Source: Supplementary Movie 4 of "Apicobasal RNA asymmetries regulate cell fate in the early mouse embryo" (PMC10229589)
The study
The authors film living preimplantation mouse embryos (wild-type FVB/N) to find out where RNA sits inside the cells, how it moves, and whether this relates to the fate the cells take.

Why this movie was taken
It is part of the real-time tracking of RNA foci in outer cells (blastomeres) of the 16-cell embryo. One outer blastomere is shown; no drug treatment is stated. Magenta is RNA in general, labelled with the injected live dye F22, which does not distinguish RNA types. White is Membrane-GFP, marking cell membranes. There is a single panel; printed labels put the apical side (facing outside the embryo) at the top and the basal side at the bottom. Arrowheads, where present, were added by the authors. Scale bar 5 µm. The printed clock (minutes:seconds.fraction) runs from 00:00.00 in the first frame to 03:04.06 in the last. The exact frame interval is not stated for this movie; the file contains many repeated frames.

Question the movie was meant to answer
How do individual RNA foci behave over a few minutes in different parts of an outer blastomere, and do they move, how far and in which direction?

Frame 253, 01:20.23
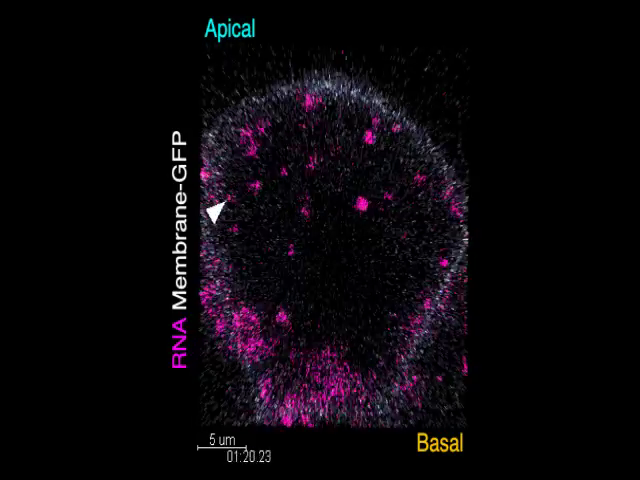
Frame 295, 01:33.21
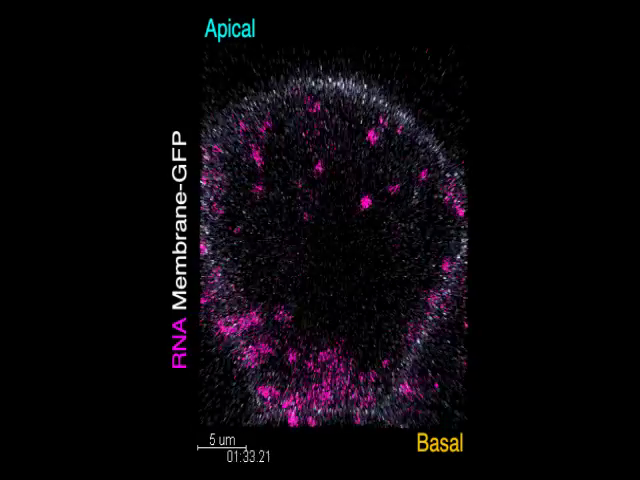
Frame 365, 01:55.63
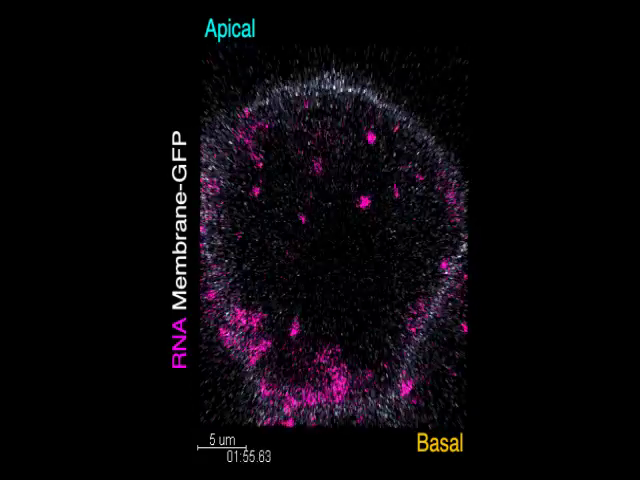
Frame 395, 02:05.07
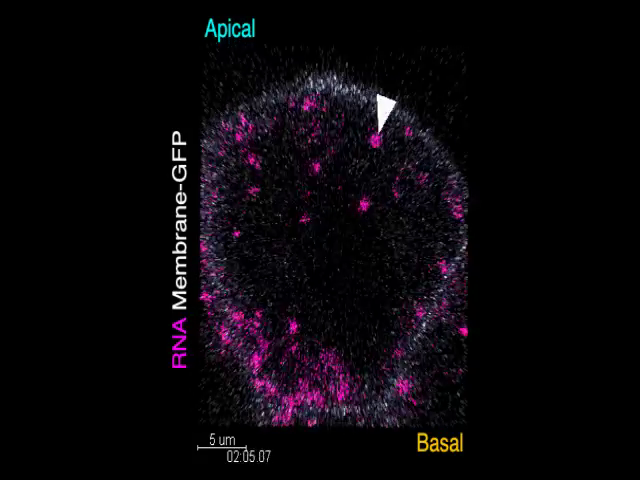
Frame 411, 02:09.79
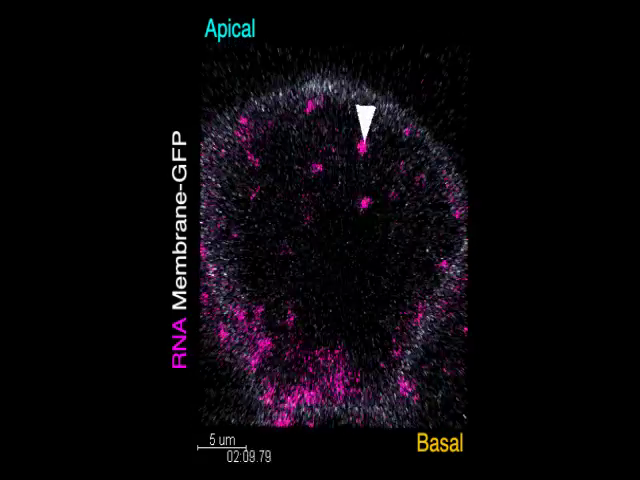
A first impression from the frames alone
A chain linking the focus to the apical cortex disappears before the focus becomes mobile. Seen: from the first frames until about 01:34 an elongated tail or satellite spots usually lie between this focus and the apical membrane. By 01:55-02:05 the focus stands alone, and it makes its largest excursion from about 02:07. At the smaller 00:57.81 excursion the chain is also broken, with one separate spot near the membrane and the focus displaced away from it. Inference: the chain could be, or mark, a tether to the apical cortex, so that losing it frees the focus. This is a temporal association in one focus. The chain may simply have left the imaged depth or bleached.

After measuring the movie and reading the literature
RNA spots vanish before a focus jumps
In one mouse embryo cell, a few RNA spots between a bright RNA clump and the outer membrane fade before one of the clump's two short jumps, but the other jump happened with a spot still there and the clump later returned without them, so a broken tether is not supported.

The tests that would decide this (neighbouring planes, an actin or microtubule label, cutting the link, many foci) cannot be run on this movie. What follows concerns one focus in one cell, with two excursions.

A large RNA focus lies about 3 µm below the apical membrane. For the first minute and a half, dimmer RNA sits between them. This is real: magenta filled 16% of the membrane-facing sector at the start, against at most 0.4% on the opposite side. It thinned to 5% at 99-107 s, 2% at 109-117 s and zero at 118-123 s. The focus made its largest move, 1.8 µm, at 126-133 s while a neighbouring focus stayed still. The order described is right for this event, though the authors' arrowhead hides part of the area during the run.

It is right for only 1 of 2 events. At 54-58 s the focus moved 1.0 µm with a satellite still visible near the membrane. Nor was the focus lastingly freed. It crept back over about 30 s to within 0.1-0.2 µm of its earlier site, and its spread afterwards (0.19 µm) lay between two chain-bearing periods (0.14 and 0.24 µm). Something other than the visible chain can keep it there. Displacement and chain signal are weakly related overall (shift p = 0.23), with little power.

Some measurements lean the other way. Both runs point away from the membrane; the chain signal dipped briefly at 59 s; and spread and largest step after loss exceed those of the first 46 s. They leave a weak tether possible, at about 5%.

The chain behaves as one to three separate spots that rearrange, not a strand. Its fading is partly general: 12 other dim foci fell to a median of half by about 137 s, and 2 of 12 vanished, but the chain area fell further, to under a fifth. Fast imaging used a single 1 µm plane according to the Methods, so dim spots can leave view; that they did so is inference.

The simplest account is small neighbouring foci dispersing, dimming or leaving the plane, and short reversing transport runs. The paper already reports apical foci as mobile (Fig. 2f; Supplementary Fig. 2d), marks this focus with arrowheads, and explains apical retention by minus-end transport. I found no cortical chain there. RNA-lysosome tethering, lysosome pausing at actin and granule anchoring in the mouse egg cortex are known. Only a one-event association remains as new. Three other movies could not test it.

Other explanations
(a) Cortical tether whose loss frees the focus: about 6%. For: order in 1 of 2 events, direction away from cortex in 2 of 2, somewhat larger largest step afterwards. Against: 1 of 2 runs with a satellite present, delay, return to site, spread within the range of the chain-bearing windows.
(b) Bleaching or display threshold alone: about 20%. For: the 12 other dim foci fell to a median 0.70 of their start by about 80 s and 0.51 by about 137 s, and 2 of 12 vanished; basal signal fell 46 to 33 by about 120 s. Against: chain-region peak fell to 19 by 115-123 s from about 107-129 (about 0.15-0.18), more than the typical dim focus, and other foci remained. The dim-focus median recovers to 0.74 at about 174 s, partly because tracks were captured by a new bright focus, so this control is rough.
(c) Satellites fused into the focus: about 4%. Focus intensity rises 155 to 183 from 90 to 123 s, within its fluctuation.
(d) Drift causes the excursions: excluded by the still reference focus.

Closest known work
Nearest: PMC10229589 (source; opened): reports apical RNA foci as mobile; differs in saying nothing of cortical satellites. What is left as new is only a temporal association in 1 of 2 runs of one focus.
PMC6890474 (passages opened): RNA granules ride on lysosomes through Annexin A11, with moving and relatively stationary associations; neurons and cell lines, tether joins RNA to lysosome, not cortex.
PMC6669925 (passages opened): dendritic lysosomes pause at F-actin patches, myosin V as tether; local holding of cargo, but neurons and labelled actin.
PMC6531442 (passages opened): cortical granules anchored in the mouse egg cortex, needing MATER; secretory granules, not RNA.
PMC5125753 (abstract only): bicoid RNA anchored at the fly oocyte anterior independently of microtubules.

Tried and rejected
Drift as cause of excursions. Noise as cause of the chain. Lasting release (return and spread). Whole-movie coupling (shift p = 0.23, low power). My first statement that confinement is unchanged was too strong: relative to B it is 0.14, 0.24 and 0.19 µm. Bleaching is a larger contributor than I first allowed: other dim foci also halved. Automatic tracks of three other apical foci show moves of 0.6-1.3 µm in 6 s, but the two largest may be tracker switches and are not used; the focus C track in a check is not used for the same reason.

